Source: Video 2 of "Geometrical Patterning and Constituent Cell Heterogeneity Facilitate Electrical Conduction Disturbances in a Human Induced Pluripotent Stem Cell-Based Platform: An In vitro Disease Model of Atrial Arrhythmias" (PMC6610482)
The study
The authors make atrial-like cardiomyocytes from human induced pluripotent stem cells (line 201B7, treated with retinoic acid), grow them as flat sheets in silicone moulds with or without a narrow strand opening into a wide circular area, with or without human atrial fibroblasts, and test how electrical excitation travels under field pacing.

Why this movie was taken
It is an optical mapping recording of the narrow isthmus mould (strand 1 to 2 mm wide) with atrial-like cardiomyocytes alone, most likely paced at 4 Hz. The pacing electrode is in another circular area, to the left outside the view. The recorded field covers the strand-to-wide transition and the area just beyond it, on the right. Cells carry the voltage dye FluoVolt; blebbistatin stops contraction. The greyscale image shows the preparation; any colour overlay presumably shows the processed voltage signal, but no key is given. The camera field is 5.76 × 4.8 mm (30 µm per pixel), sampled every 5 or 10 ms; movie playback timing is not stated.

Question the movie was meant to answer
How does paced electrical activity behave across the field over time?

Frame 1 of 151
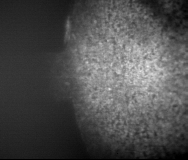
Atrial-like cardiomyocytes derived from human iPS cells form a continuous electrical sheet here, filling a wide circular area that is fed by a narrow strand. Each cell fires when sodium current, and then calcium current, depolarizes its membrane. Gap junctions pass that current to resting neighbours, so excitation travels as a wave and leaves a refractory wake behind it. The geometry tests this relay: where the strand opens out, a few depolarized cells (the source) must charge many resting ones (the sink). In other cardiac preparations, this mismatch slows, bends or blocks the wavefront, especially at fast rates, when cells have little time to recover. Pacing, probably at 4 Hz, leaves about 250 ms per beat for recovery.

The sheet looks confluent, its mottled FluoVolt staining unbroken from the curved mould edge across the wide area, and the strand mouth spans roughly 1.5 mm. The strand itself is much dimmer, perhaps from weaker illumination or sparser cells, so its continuity cannot be judged. No activation signal overlies the tissue, which fits a sheet at rest between paced beats, though the display may simply not show activity yet. Resting brightness reflects dye loading, cell density and illumination, so it does not measure voltage. Blebbistatin uncouples contraction, so later signal changes should mostly report voltage rather than movement.

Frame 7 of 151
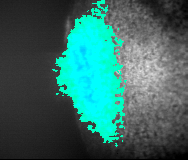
The paced beat has probably come through the strand and is exciting the wide sheet: the strand mouth and the adjoining third of the wide area now carry activation signal, while cells farther out show none. Cells at the mouth have thus charged the larger population beyond it, so the expansion has not blocked this beat. Excitation reaches about 1.7 mm ahead of the mouth and about 1.5 mm sideways along the mould wall from each of its corners. This similar reach suggests gap-junction current spreading outward in all directions without strong bias, though a single snapshot cannot give direction or speed.

The overlay shows a different level in a central band than at its margins, probably because cells there are further into the action potential than those at the front. The ragged leading fringe could be cells just crossing threshold, uneven coupling or thresholding noise. Signal stops within the dim strand, probably from weak fluorescence, so conduction there remains inferred.

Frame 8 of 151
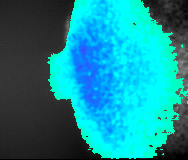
The sheet is relaying the paced beat outward: cells across most of the wide area have now depolarized, and the front has advanced about 1.7 mm along the strand's axis. If successive frames are single 5 or 10 ms samples, that is roughly 34 or 17 cm/s, but the playback timing is unknown. The front is convex, leading opposite the mouth and lagging toward both sides, as expected when current fans out from a narrow source. It shows no block or detour.

Gaps in the earlier leading fringe have filled in, so those cells were excitable. They probably crossed threshold slightly later, though detection noise could look the same. Behind the front, the band just inside the mouth has moved furthest along the overlay's scale, supporting a still-developing upstroke as sodium and calcium channels open, although filtering may stretch it. No cells visibly repolarize yet. The strand's lower level probably reflects its weak fluorescence rather than later activation.

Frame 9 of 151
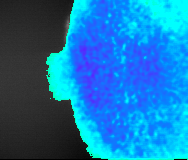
The paced beat has now captured the whole visible wide area. The last resting cells, at the far edge and in both far corners, have depolarized, and the front has left the field with no block or turning back. The corner where staining is dimmest had the most resting tissue left and still sits lowest on the overlay's scale, as expected for cells reached late by a convex front. The mapped sheet is excited together, so the wave's excited length exceeds the roughly 3.5 mm of wide area in view along the strand's axis, leaving no repolarized gap for local re-entry.

Cells near the mouth rose much less than those farther out, which nearly caught up, suggesting that the first-activated cells are nearing their action potential peak, where inward current no longer strongly exceeds outward current. Scattered low patches probably reflect uneven staining, noise or slower cells. The rim along the mould wall stays low despite early activation, so its level, which I earlier linked to timing, more likely reflects weak signal or edge smoothing.

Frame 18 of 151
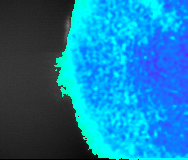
The sheet has passed its peak and is now repolarizing. Cells on the far side finished depolarizing about two frames after the last note, while those near the mouth had already levelled off, which supports the idea that the mouth cells were close to their peak. Since then the signal has sagged gradually across the wide area, most plainly near the mouth and along the mould wall. The rise took about three frames at any one place, while this decline is slow and still incomplete. That asymmetry fits fast inward current followed by calcium current inactivating as potassium currents gain the upper hand.

Recovery probably follows activation order, leaving cells beyond the mouth to repolarize last. However, the far side also peaked higher, so stronger signal there could exaggerate the gradient. The strand's active zone has frayed and shrunk toward the mouth, as early repolarization would produce, though weak fluorescence falling below the display threshold would do the same. Some patches in the off-axis corner remain low after its late rise, so delayed arrival does not fully explain them. No second wave has entered.

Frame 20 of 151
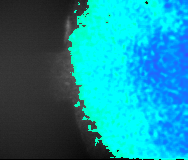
The sheet's repolarization is gathering pace, as expected when calcium current wanes and potassium currents dominate the later part of the action potential. The near half of the wide area has fallen to an almost uniform lower level, with a larger drop in the latest frame than in the one before. Cells at the strand mouth and along the mould wall have now dropped below the display threshold, leaving a ragged inactive margin up to roughly 0.5 mm wide. Cells on the far side are falling too but remain the most depolarized.

This overall gradient still fits recovery in activation order. However, the margin is clearing at least as deeply along the wall away from the mouth as at the mouth itself, so my earlier timing explanation is incomplete: low signal at the rim probably contributes. Cells near the mouth may be regaining sodium channel availability, but their excitability remains untested because no new wave has entered.

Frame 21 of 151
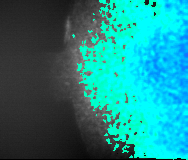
The sheet has entered its fastest visible phase of repolarization, probably because potassium current now clearly outweighs the fading calcium current. In a single frame, cells along the mould wall fell below threshold in a strip about 0.3 mm deeper at the mouth and 0.4 to 0.8 mm deeper to either side. Cells farther out also dropped, leaving the on-axis far side most depolarized.

The mouth cells fired early yet are not clearing furthest, which seems to break activation order. The flanks along the wall, however, peaked at a much lower signal than the mouth, and the on-axis far side peaked highest, so one fixed display level is crossed early in the first and late in the second. Judged against each region's own peak, the mouth cells lead the recovery and the far side trails, in the order they fired. The shape therefore probably reflects signal size more than action potential duration. Small inactive holes now dot the tissue up to about 1.5 mm beyond the mouth. Gap-junction coupling should smooth voltage over such short distances, so many are probably noise near threshold. Cells near the wall may be regaining excitability, but no second wave has tested them.

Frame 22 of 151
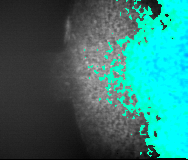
Repolarization has now carried roughly the near half of the wide sheet below threshold, with the edge of still-depolarized tissue retreating about 0.9 mm on average in one frame and up to 1.2 mm on the flanks. The activation front covered about 1.7 mm per frame, so recovery shows no faster sweep than the upstroke did. This is probably not a wave relayed between neighbours. Each cell ends its own action potential as potassium current pulls it down, a similar time after it fired. Far-side cells fell in the same interval, already past the steepest part of their own recovery or close to it.

The edge roughly parallels the mould wall, and the depolarized region bulges back toward the mouth on-axis. The activation front bulged the other way, but on-axis cells gave larger peak signals than the flanks, so they stay above a fixed level for longer. Weaker signal toward the flanks therefore probably accounts for the shape without shorter action potentials; the off-axis inactive hole, now about 0.5 mm across, sits where resting fluorescence is dim. Scattered islands near the edge are probably threshold noise. Recovered cells now separate the mouth from the depolarized tissue, but no new beat has tested them.

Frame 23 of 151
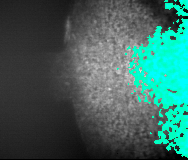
The sheet is still repolarizing, and cells in roughly the outer third of the wide area are the last ones above threshold. These cells dropped to a lower level throughout in one frame, which suggests potassium current is ending their action potentials within a few milliseconds of each other rather than a recovery wave being relayed between neighbours. The edge retreated about 0.7 mm on average, less than in the previous interval, and unevenly: over 1 mm on the flank toward the dim corner but about 0.3 mm on the other. On-axis it is crossing tissue whose peak signal rises steeply outward, and such a gradient would slow the edge without slower repolarization.

The depolarized region now narrows to an on-axis tongue, and the late-firing corner has broken into islands as its inactive hole joined the recovered tissue. That corner's peak signal was about a third lower than on the far axis. Relative to its own peak it recovers as late as any tissue in view, so its early clearing does not contradict recovery in activation order. Staining brightness is a poorer guide than peak signal: brightly stained tissue near the mouth cleared earlier because its signal peaked lower. Nearly all the stray islands nearer the mouth have gone, consistent with signal lingering at threshold. No new beat has arrived.

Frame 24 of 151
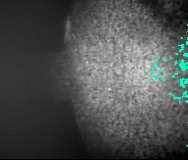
The sheet has almost finished repolarizing: nearly all of the outer third, the last depolarized region, fell below the display threshold within one frame. Only scattered islands, mostly under about 0.3 mm across, remain on and near the strand's axis and at the field edge. Cells there had already reached similar low levels, so potassium current probably carried them across threshold almost together. The steeper gradient I inferred last time was therefore at most local to the edge.

The islands are probably cells or signal lingering near threshold, not a new focus. Some overlie brightly stained on-axis tissue, so strong fluorescence may have exaggerated the on-axis tongue, but others persist where staining is dim.

If frames are single 5 or 10 ms samples, far-side cells stayed above threshold for roughly 75 to 160 ms, which would leave time for recovery within a 250 ms cycle. No re-excitation has followed, but only the next beat can test excitability.

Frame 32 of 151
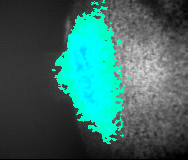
A second beat has come out of the strand and is exciting the wide sheet, which answers the excitability question left open: the cells near the mouth had recovered enough to fire again. The whole field first fell below threshold, so this is a new activation rather than persistence of the last islands. It starts at the mouth and reaches about 1.6 mm into the wide area, with cells farther out still at rest. A band just inside the mouth is furthest along its upstroke, again placing the source in the strand.

This nearly matches the early stage of the first beat, 25 frames ago. If pacing is 4 Hz, each frame is therefore about 10 ms, favouring my slower estimate of roughly 17 cm/s and an excited time near 150 ms on the far side. Near-mouth cells then had about 100 ms below threshold, probably enough for sodium channels to recover. The repeated pattern argues against progressive block so far, but capture of the far side is still to be shown.

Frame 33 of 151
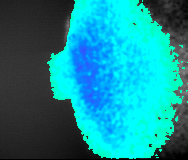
The sheet is carrying the second beat outward without faltering: cells across most of the wide area have now depolarized, and the front has moved about 1.8 mm farther along the strand's axis. At the inferred 10 ms per frame, that is roughly 18 cm/s, close to the first beat at the same stage. The cells beyond the expansion have therefore probably recovered enough sodium current to sustain conduction at this rate, with no visible beat-to-beat slowing at this time resolution.

The front is again convex and unbroken, with the off-axis corner still at rest, so its lag repeats and probably reflects the geometry of spread. Gaps in the previous fringe have filled, showing that those cells were excitable. Behind the front, cells inside the mouth have depolarized further, in a band parallel to the wall. The strand's end and wall rim crossed threshold only now in places, despite lying nearer the source, which supports weak signal there over late activation. Complete capture is not yet shown.

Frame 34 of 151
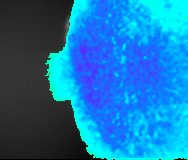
The second beat has now captured the whole visible wide area, so at this pacing rate the expansion passes both recorded beats one-to-one. The last resting cells, at the far edge and in both far corners, have depolarized without block or detour. They complete capture 25 frames after the first beat did, matching the interval at both earlier stages. Any beat-to-beat conduction delay is therefore too small to resolve, probably under about 10 ms. This suggests that sodium current recovers enough between these beats across the field, including where cells repolarized last.

The on-axis cells in the middle of the wide area have nearly caught up with the mouth cells, which rose less and are probably approaching their peak. The dim off-axis corner again sits lowest, as expected after its late arrival. Small low patches remain inside depolarized tissue but did not stop the wave, so they are more likely uneven signal or slightly slower cells than inexcitable gaps. With no resting tissue left in view, the wave has no local path for re-entry.

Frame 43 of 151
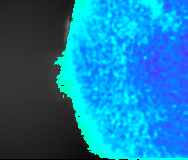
The sheet has passed the peak of the second action potential and is repolarizing slowly, probably as calcium current inactivates and potassium currents begin to dominate. Mouth cells peaked first and were already declining while on-axis far-side cells were near their maximum, one to three frames after capture, or about 10 to 30 ms at the inferred rate. The decline then deepened gradually across the wide area, leaving the far side most depolarized. Within the strand, the active edge held for several frames, then frayed and retreated by roughly 0.2 to 0.4 mm, though its weak signal may exaggerate early recovery.

The first beat looked much the same 25 frames earlier, so there is no obvious alternation in action potential duration so far; complete recovery will test this better. The low patches near the off-axis corner have also recurred, although cells around them rose. Late arrival explained their level only briefly, and their persistence points to a fixed local difference in signal or cells. No new wave has entered.

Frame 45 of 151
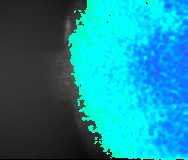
The sheet is moving from slow decline into faster repolarization of its second beat, probably as potassium currents outweigh waning calcium current. Cells fell only modestly in the first frame of this interval and more in the second, bringing the near half of the wide area to an almost uniform low level. The strand's remaining active zone cleared first, followed by cells along the wall on both flanks, leaving an inactive margin up to roughly 0.4 to 0.5 mm deep. Cells farther out also fell, and those near the axis remain the most depolarized.

The first beat reached this stage 25 frames earlier, so any alternation in early repolarization is probably below about 10 ms. The margin is uneven: cells beside one corner of the mouth still hold signal almost to the wall, while those farther along have cleared. The wall tissue peaked lowest in this beat too, so it meets a fixed level soonest. Relative to each region's own peak, cells near the mouth are further into recovery than those on the far side, as activation order predicts. No new wave has entered.

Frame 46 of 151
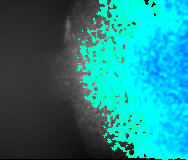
The sheet has entered its fast phase of repolarization in the second beat, probably because potassium current now clearly exceeds the remaining calcium current. In one frame, cells along the wall dropped below threshold in a strip about 0.3 mm deeper at the mouth and 0.4 to 0.7 mm deeper on the flanks. Cells farther out fell too without yet reaching threshold, with the on-axis far side last.

The first beat accelerated in the same way 25 frames earlier, and its flanks also cleared ahead of the early-firing mouth. That repetition points to a stable regional difference rather than beat-specific chance. Peak signal is the likeliest one: it was again much lower on the wall flanks than at the mouth, and against their own peaks the flanks do not lead. Many small holes up to about 1.7 mm beyond the mouth are probably noise in tissue close to threshold. A larger gap, however, is opening again in the dim off-axis region, where weak fluorescence may hasten apparent recovery. No new wave has entered.

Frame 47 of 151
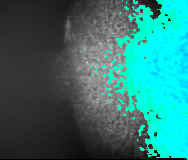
Potassium current has now probably carried roughly the near half of the wide sheet below threshold in the second beat. The edge of still-depolarized tissue retreated about 0.9 mm on average, and 1.1 to 1.2 mm on the flanks. At the inferred 10 ms per frame, that is around 9 to 12 cm/s, slower than the roughly 18 cm/s upstroke. Recovery therefore does not flash across the sheet ahead of the pace set by activation. Each cell probably ends its own action potential a similar time after it fired, so far-side cells trail mouth cells by about the 15 to 20 ms they lost on the way in. The edge is not a true velocity, because tissue with a larger signal crosses a fixed level later. Far-side cells also fell in the same interval.

The first beat did the same 25 frames earlier, down to the slight on-axis bulge and the off-axis gap, now about 0.6 mm across in dim tissue. No alternation in duration is therefore evident at this resolution. Residual islands cluster on-axis, where larger signals hold tissue near threshold for longer. No new wave has entered.

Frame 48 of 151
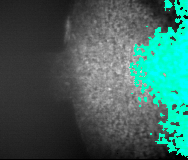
The second action potential is in its final repolarization, with only the outer third of the wide area still above threshold. Cells throughout this remnant fell to a lower level in one frame, so potassium current is probably ending their action potentials within a few milliseconds of each other. The edge retreated about 0.4 mm on-axis. On the flanks it moved unevenly, over 1 mm toward the dim corner but only about 0.3 mm on the other side, turning the slight on-axis bulge into a tongue pointing back toward the mouth.

Both flanks are now breaking up, and the off-axis gap has merged with recovered tissue, leaving islands in the corner that fired last. The first beat made the same pattern 25 frames earlier, so it is a stable property of this sheet. Tissue near the far axis gave the largest peak signals in both beats and so crosses a fixed level last; longer action potentials there are not needed to explain the tongue. Random threshold noise would not recreate it, although it may explain the small holes. Recovered cells again lie between the strand and the depolarized remnant, and no new wave has entered.

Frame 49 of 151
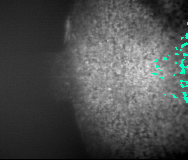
The sheet has all but completed its second repolarization: potassium current has probably carried the remaining outer-third cells below threshold almost together, since nearly all of that region cleared in one frame. Only scattered islands remain, some near the strand's axis and most in a broken strip at the field edge, while both flanks, including the off-axis corner that fired last, are clear. The display therefore again clears last near the axis, where the signal peaked highest. Relative to its own peak, the off-axis corner recovers at least about as late, so this ending does not show that on-axis cells have longer action potentials. These small, disconnected patches are probably tissue lingering at threshold, not a new focus.

The first beat reached this stage 25 frames earlier, having also captured the far side 25 frames earlier. Far-side signal thus stayed above threshold about 150 to 160 ms at the inferred 10 ms per frame in both beats, so these two beats show no alternation in duration at this resolution. If pacing continues, these cells should have roughly 90 ms below threshold before the next wave, an interval that already sufficed once.

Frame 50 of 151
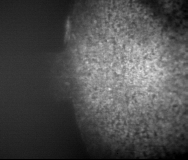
The sheet has finished its second repolarization: the last islands of depolarized cells, near the strand's axis and at the outer field edge, have all dropped below the display threshold within one frame. None of them grew or excited its neighbours before disappearing. This supports reading them as tissue lingering at threshold as potassium current completed recovery, and argues against a new focus or an afterdepolarization strong enough to trigger a beat.

The whole visible wide area is now in its quiet interval, with no depolarized patch left to sustain local re-entry. Subthreshold signal does not prove that every cell has reached full resting potential, but sodium channels are probably regaining availability everywhere. If the 25-frame rhythm holds, the next wave should leave the strand in about seven frames, roughly 70 ms at the inferred rate. Near-mouth cells will have rested longer than that, having cleared earlier. Only that beat can show whether capture continues one-to-one.

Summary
Atrial-like cardiomyocytes relay excitation through gap junctions. In each cell, inward sodium and then calcium current probably drive the action potential, and potassium currents end it. The sheet was quiet through frame 6. At frame 7 a wave had emerged from the strand, and by frame 9 its convex front had filled the visible wide area. The signal peaked within about two frames, sagged slowly through frame 18, then fell quickly from frames 20 to 24. A second beat began at frame 32, captured the field by frame 34 and cleared by frame 50. Four more followed, starting at frames 57, 82, 107 and 132, and the last cleared at frame 150. If pacing was 4 Hz, a frame is about 10 ms, conduction about 14 to 18 cm/s and far-side time above threshold about 150 to 160 ms. At 5 ms per frame, the rate would instead be 8 Hz, speeds would double and durations halve. Another recording of this sheet repeats every 20 frames, which fits 5 Hz at 10 ms. Atrial-like sheets from human embryonic stem cells conducted more slowly, at 2.5 to 8.5 cm/s (PMC5509676).

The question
Paced activity crosses the expansion as an orderly wave, captures the whole visible wide area, recovers and repeats. All six beats capture within three frames of appearing, 25 frames apart, without block, detour or re-entry, and all return below threshold. Time above threshold does not alternate. In the 20-frame recording of the same sheet, far-side time above threshold does alternate, by nearly one frame, so alternation of that size would have been seen here. Over the six beats the front at the matching frame falls about 0.2 mm less far, and mid-field and far-side times shorten by about half a frame; slight adaptation, signal loss or clock drift could each do this. The movie answers the question well for six beats. The stimulus is not shown, weak strand signal hides conduction there, and slowing briefer than a frame at the mouth would be missed.

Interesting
First, recovery appears not to retrace activation, since the flanks clear before the early-firing mouth and on-axis tissue clears last. That pattern follows local peak signal. At 60% of each region's own peak, recovery follows the order of firing and durations are nearly uniform. I am fairly confident, although the resting level is not displayed and had to be assumed over a range. Raw traces with a true baseline, and pacing from the opposite side, would test it.

Second, the repolarization edge moves about 0.9 mm per frame, slower than the 1.7 to 1.8 mm of the upstroke, and far-side recovery trails the mouth by about the 15 to 20 ms of the activation delay. Coupled cells thus probably have similar action potential durations, leaving little voltage dispersion to support re-entry. Faster sampling and partial gap-junction block would test this.

Third, the dim off-axis region fires late, holds persistently low patches and opens a hole early in recovery. Its delay fits its distance from the mouth at the same conduction speed, and its early hole fits its low signal. It may hold fewer or different cells, but weak signal is enough to explain what is seen. Staining for nuclei, troponin and connexins, with patch-clamp recordings, could distinguish these.

